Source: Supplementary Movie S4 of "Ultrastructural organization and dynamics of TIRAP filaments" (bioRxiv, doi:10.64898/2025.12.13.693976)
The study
The authors examine how the human adaptor protein TIRAP (MAL), which acts in Toll-like receptor signalling, behaves in solution, on artificial membranes and in cells, and what its N-terminal phosphoinositide-binding motif does.

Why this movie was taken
It is one of a set comparing two protein concentrations (1 and 10 µM) on two membrane compositions (DOPC alone, or DOPC with PIP2). There are no cells. Purified full-length His6-tagged human TIRAP (1 µM), pre-labelled with 100 nM of the dye Dy547-trisNTA, was applied to a supported lipid bilayer of DOPC:PIP2 (95:5 mol%) on glass at 37°C. TIRF microscopy detects fluorescence close to the glass surface. The single panel shows the Dy547 signal from labelled TIRAP in a black-orange-yellow scale, brighter meaning more signal. Images were recorded at 1 per second for 400 s; the movie uses 50-frame temporal binning, giving 9 frames, with a printed clock from 0 to 400 s. Whether brightness scaling is constant between frames is not stated. Scale bar 2 µm.

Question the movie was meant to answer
How do the amount and spatial distribution of TIRAP signal at a PIP2-containing bilayer change over time, if at all, at the lower protein concentration?

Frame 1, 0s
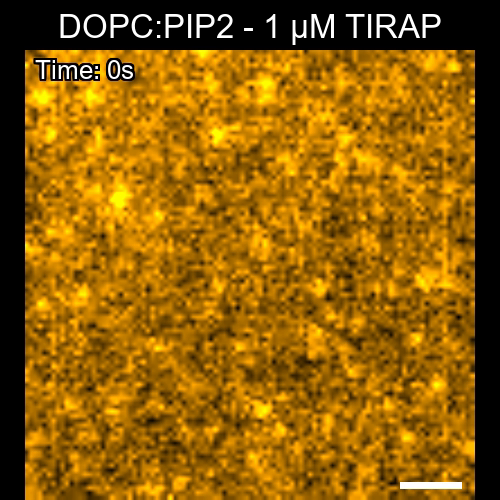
TIRAP is a sorting adaptor: in cells, its basic N-terminal motif binds phosphoinositides such as PIP2 at the plasma membrane, and its C-terminal TIR domain connects activated TLR2 or TLR4 to MyD88. Other work shows that purified TIR domains of this protein can assemble into filaments (PMC8110528), so a membrane could concentrate TIRAP and help it to cluster. Here the pathway is reduced to purified TIRAP and a fluid DOPC bilayer with 5% PIP2, without receptor or MyD88. The experiment asks whether 1 µM protein is enough for TIRAP to accumulate or assemble at the lipid surface. Dye is present at one per ten proteins, so most TIRAP is probably unseen.

At the start, TIRAP can be made out only as a score or so of faint spots, each well under a micrometre wide, on a background that is slightly stronger on one side of the field. No large clusters or filaments stand out. The grain over the whole field is mostly camera noise, strong enough to hide dim puncta, so the uniform look does not show that TIRAP is dispersed. The spots could be small oligomers, protein on membrane defects, or chance noise. One frame cannot separate bound TIRAP from TIRAP or free dye in solution within the evanescent field. Spots that stay in the same place would be real deposits; growth would support assembly.

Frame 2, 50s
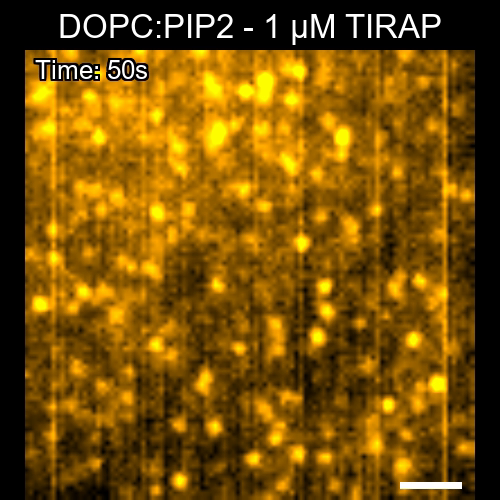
TIRAP now stands out as roughly eighty discrete spots on the PIP2 bilayer, but much of this pattern was probably there at the start. Of the thirty brightest spots at 0 s, about two thirds lie at sites that are bright now, where chance would give one or two, and their early strength is what the present spots would show at the earlier, lower display contrast. The main change is therefore that averaging has removed the noise that hid them, and the movie does not show an even layer of TIRAP condensing into puncta. Some sites did change: one of the brightest early spots has faded.

Most spots are about 0.4 µm wide at half height, close to the optical limit, so the true assemblies may be much smaller; a few larger or elongated ones could be neighbouring spots that merge optically. TIRAP was evidently on the surface very early, probably captured by PIP2 through its basic motif, with TIR domains perhaps holding small oligomers together. Adsorption at bilayer defects or landing of preformed aggregates would look similar.

Unknown contrast scaling prevents reading the darker gaps as protein loss. The straight vertical lines are camera columns, not filaments.

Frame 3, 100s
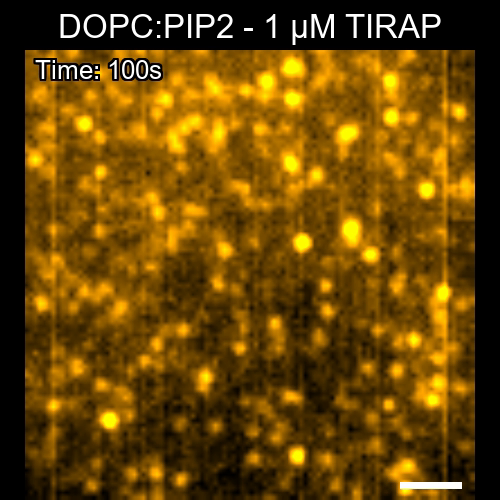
TIRAP deposits on the PIP2 bilayer are being reshuffled: about a third of the thirty brightest sites at 50 s are no longer among the sixty brightest, and several strong new ones have replaced them. The largest gain is at lower left, where a bright assembly now stands at a site that was barely visible; others appear at upper right and lower right, and an elongated spot right of centre in the upper half brightens in place. Meanwhile one of the largest earlier clusters near the top dims, as do bright spots near the right edge and below the centre. The number of spots stays similar, and none has become a filament or a continuous patch. The whole field also darkens, but the fixed camera pattern weakens with it, so at least part of that is display scaling rather than TIRAP leaving.

A singly bound TIRAP on a fluid bilayer would probably diffuse micrometres in 50 s and blur into the background, so the fixed spots are either oligomers held by many contacts or protein caught at bilayer defects. Persistence therefore does not by itself prove assembly. New spots probably reflect arrival from solution or local recruitment. Dimming of single sites could be TIRAP leaving, but dye bleaching or detachment from the His tag would look the same, particularly with so few dyes per protein.

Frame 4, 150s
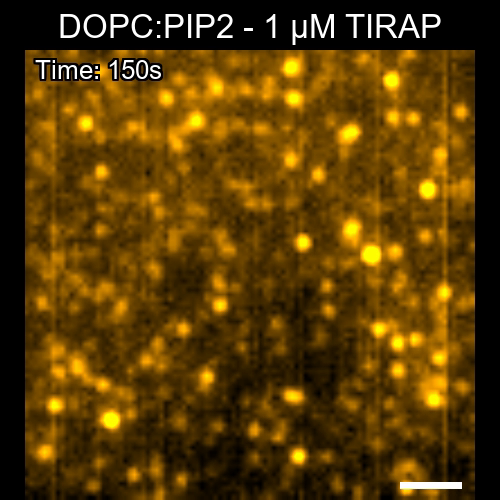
TIRAP now keeps most of its sites on the PIP2 bilayer: nearly all of the thirty brightest deposits at 100 s are still bright, so turnover has slowed and there is no general build-up. The clearest gain is a new assembly left of centre, bright where nothing was distinct before. Another, right of centre, becomes markedly brighter while staying put; its neighbour about 1 µm away dims somewhat, but nothing visible links the two. Bleaching cannot produce a gain, so these sites probably received more labelled TIRAP, or fresh dye on protein already there. The wider outline of the brightest may only reflect display saturation.

Other new spots appear where signal was weak, including two that join existing spots in the lower right, while a bright spot near the top and one at the left edge fade.

Each frame averages about 50 s, so brightness combines the amount of label with time spent at the site. A particle that landed partway through the last interval and stayed would seem to grow without adding any TIRAP, so brightening alone does not prove assembly. Filaments and continuous patches are still absent.

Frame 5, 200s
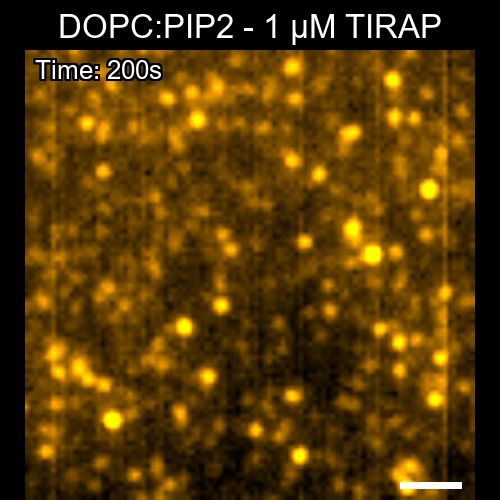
TIRAP at the PIP2 bilayer is mostly holding its sites, with local gains and losses still roughly balanced. The assembly right of centre that brightened in the last interval stays bright and fixed, so that gain was not a brief visit, though display saturation would hide further growth. Another site, left of centre in the lower half, now brightens clearly in place, while one near the left edge and one near the top dim. Long-lived sites beside changing ones suggest that TIRAP is held by many contacts, perhaps both PIP2 and TIR–TIR, or trapped at bilayer defects.

Two groups now exceed a single optical spot. At lower left, signal strengthens between existing spots, making a beaded row about 1 µm long; at lower right, a faint irregular ring brightens. These could be neighbouring oligomers blurred together, or TIRAP collecting along a defect or adhered vesicle. Neither is convincing evidence of a filament.

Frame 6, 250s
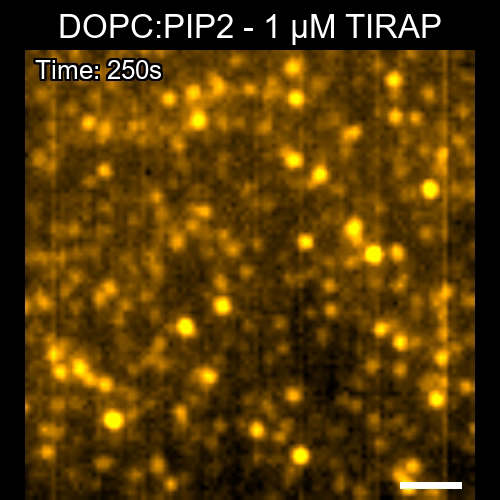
TIRAP is mostly being retained at the sites it already occupies on the PIP2 bilayer, with small gains and losses and no net build-up. The brightest assemblies persist in place, and the two neighbours above the middle brighten, as does a spot near the top that had dimmed earlier. Meanwhile an elongated group to their right weakens, a pair left of centre dims, and faint signal appears nearby. A site that dims and then recovers was probably not lost: TIRAP or dye may have rebound to a lasting anchor, such as an oligomer or bilayer defect. With one dye per ten proteins, gaining or losing a single dye could visibly change a small oligomer, so these swings need not mean large changes in TIRAP number.

The beaded row at lower left persists without clearly lengthening, which fits neighbouring deposits better than a growing filament. The ring at lower right weakens and breaks up, so its earlier brightening was not the start of a stable, expanding assembly.

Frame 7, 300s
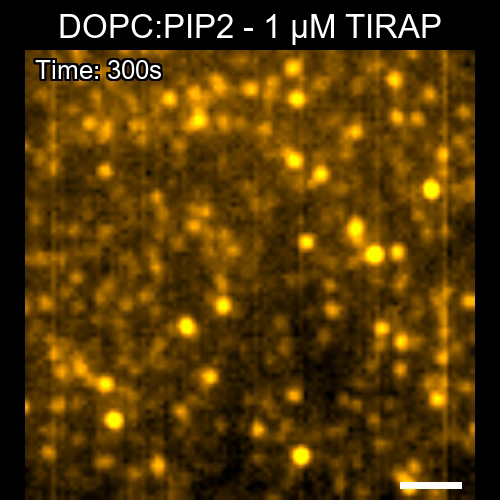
TIRAP is still held at its strongest sites on the PIP2 bilayer, while several weaker deposits lose signal, so there is again no general build-up. The clearest change is in the beaded row at lower left: its upper beads and the two spots beside them dim by about a third, while the bead at the lower end brightens in place. Beads that change independently fit separate TIRAP deposits better than one continuous filament. Nothing shows protein moving from one bead to the next.

Left of centre, the pair that dimmed in the last interval stays faint with little further change, but two single spots near it fade. A spot at the right edge and another near the top brighten, so some sites still gain label. Larger assemblies may retain TIRAP better because they have more PIP2 and TIR–TIR contacts. However, a site with many dyes would also be less affected by losing one to bleaching or detachment, and display saturation could hide losses at the brightest sites.

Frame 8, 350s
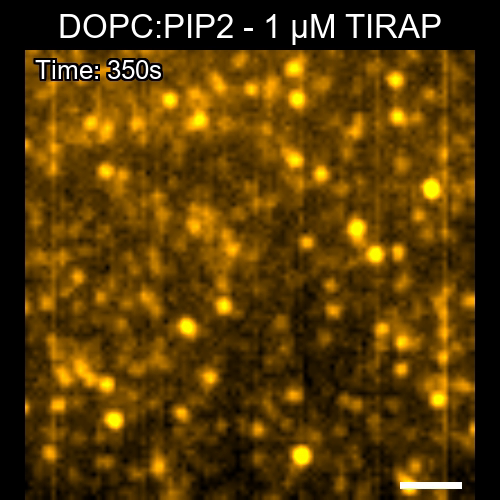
TIRAP on the PIP2 bilayer keeps its strongest assemblies in place, while weaker sites gain or lose label without overall build-up. In the lower-left row, a middle bead, one spot beside the row and the spot just below it partly recover at the same positions, whereas the uppermost bead and the other side spot do not clearly change. For those that recover, the dimming in the last interval was reversible fluctuation, which weakens the idea that smaller deposits simply retain TIRAP less well. Bleaching alone cannot explain the recovery; fresh TIRAP or dye probably bound to sites that had persisted.

Left of centre, the faint pair and a spot about 1 µm from it brighten, and weak haze now fills some of the space between. This could be new TIRAP spreading over a patch of membrane, or several dim deposits that are not resolved.

Elsewhere, a spot at upper left brightens and a faint neighbour appears about half a micrometre away, while a spot just right of centre dims clearly. The neighbour could be newly landed TIRAP, but one 50 s average cannot show whether it will last or whether the existing assembly recruited it. The row has not lengthened, and no filament or continuous patch has formed at 1 µM.

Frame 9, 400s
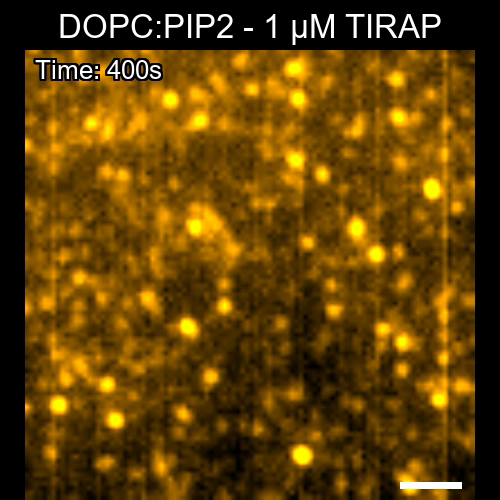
TIRAP ends the recording still exchanging at scattered sites on the PIP2 bilayer, with its strongest assemblies in place and no clear overall build-up. The field looks brighter as a whole, but the fixed camera pattern strengthens with it, so this is probably display scaling. Against that rise, two sites gain label clearly where they stood: a spot below the lower-left row, and one left of centre. Beside the latter, the earlier haze strengthens into a band about 2 µm long. TIRAP probably bound more to an existing patch, perhaps a bilayer irregularity or adhered membrane, or to several unresolved oligomers. Its uneven, diffuse look is weak evidence for a filament.

In the lower-left row, the beads that had just recovered dim again, so their label keeps fluctuating. At upper left, the recent neighbour persists while the older spot dims, so it was not a brief landing, but the pair shows no joint growth. A spot right of centre also fades.

Over 400 s, 1 µM TIRAP therefore shows puncta with fluctuating label. Most of the brightest were established by 100 s, though few were prominent at 50 s. Whether PIP2 causes them needs the DOPC-only comparison, since defects or preformed aggregates remain possible.

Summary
TIRAP is an adaptor that links activated TLR2 and TLR4 to MyD88. Its basic N-terminal motif binds phosphoinositides such as PIP2 (PMC5320522), and in other work its TIR domains assemble into filaments (PMC8110528). Here, 1 µM TIRAP met a PIP2 bilayer without receptor or MyD88. At 0 s camera noise hid all but a few faint spots. At 50 s roughly eighty discrete puncta stood out, but many were probably present at the start and were revealed by averaging.

Between 50 and 100 s the pattern was reshuffled: about a third of the thirty brightest sites dropped out of the sixty brightest, and new ones appeared. From 150 s almost all the brightest sites kept their places, while weaker ones brightened, dimmed and sometimes recovered. New label reached sites left and right of centre at 150 s, a lower-left row partly faded at 300 s, partly recovered at 350 s and dimmed again at 400 s, and a haze left of centre at 350 s became a band at 400 s. PIP2 binding plus TIR–TIR contacts probably hold such deposits, but bilayer defects or preformed aggregates could too. No clear filament or continuous patch formed.

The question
The movie answers this partly. Spatially, TIRAP is in scattered, mostly near-diffraction-limited puncta from the first well-averaged frame at 50 s, and probably from 0 s. It remains punctate, with early turnover that slows and a roughly constant number of spots. Amount is less certain: the fixed camera pattern weakens and strengthens with the background, so contrast was probably rescaled between frames, and the fall in brightness up to 150 s and the rise at 400 s cannot be read as TIRAP lost or gained. Bleaching may offset binding, bright spots saturate, and only about one protein in ten can carry dye. The companion recording on DOPC alone also shows lasting puncta at 1 µM, so PIP2 is not required for them. They are fewer there, rising from about ten to a few dozen, against about a hundred here by the same noise-based count, which fits PIP2 helping recruitment. That is one field per condition. At 10 µM on PIP2, elongated and then connected structures form by 200 s, which 1 µM does not do here.

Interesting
First, the lasting puncta hardly move relative to one another; they share only a slight drift of about 0.2 µm, probably of the stage. Most of the brightest at the end were already prominent at 100 s, but few were at 50 s. TIRAP may be in multivalent oligomers or pinned at defects. I am confident of the immobility, not its cause. Single-particle tracking with a lipid dye, and FRAP of the bilayer, would separate these.

Second, some sites dim and recover in place, and neighbours change independently. Lasting anchors may exchange TIRAP, but dye could instead exchange on the His tag or blink. I am moderately sure of the recovery. Covalently labelled TIRAP, two-colour exchange and unbinned traces would test it.

Third, a partial ring at lower right, visible by 100 s and strong at 200 s, largely broke up, whereas a hazy band about 2 µm long strengthened by 400 s. TIRAP may mark irregular membrane or form loose, short-lived assemblies. I have low confidence in either, and the scale bar hides part of the ring. Lipid co-imaging, atomic force microscopy and an assembly-deficient TIR mutant would help.

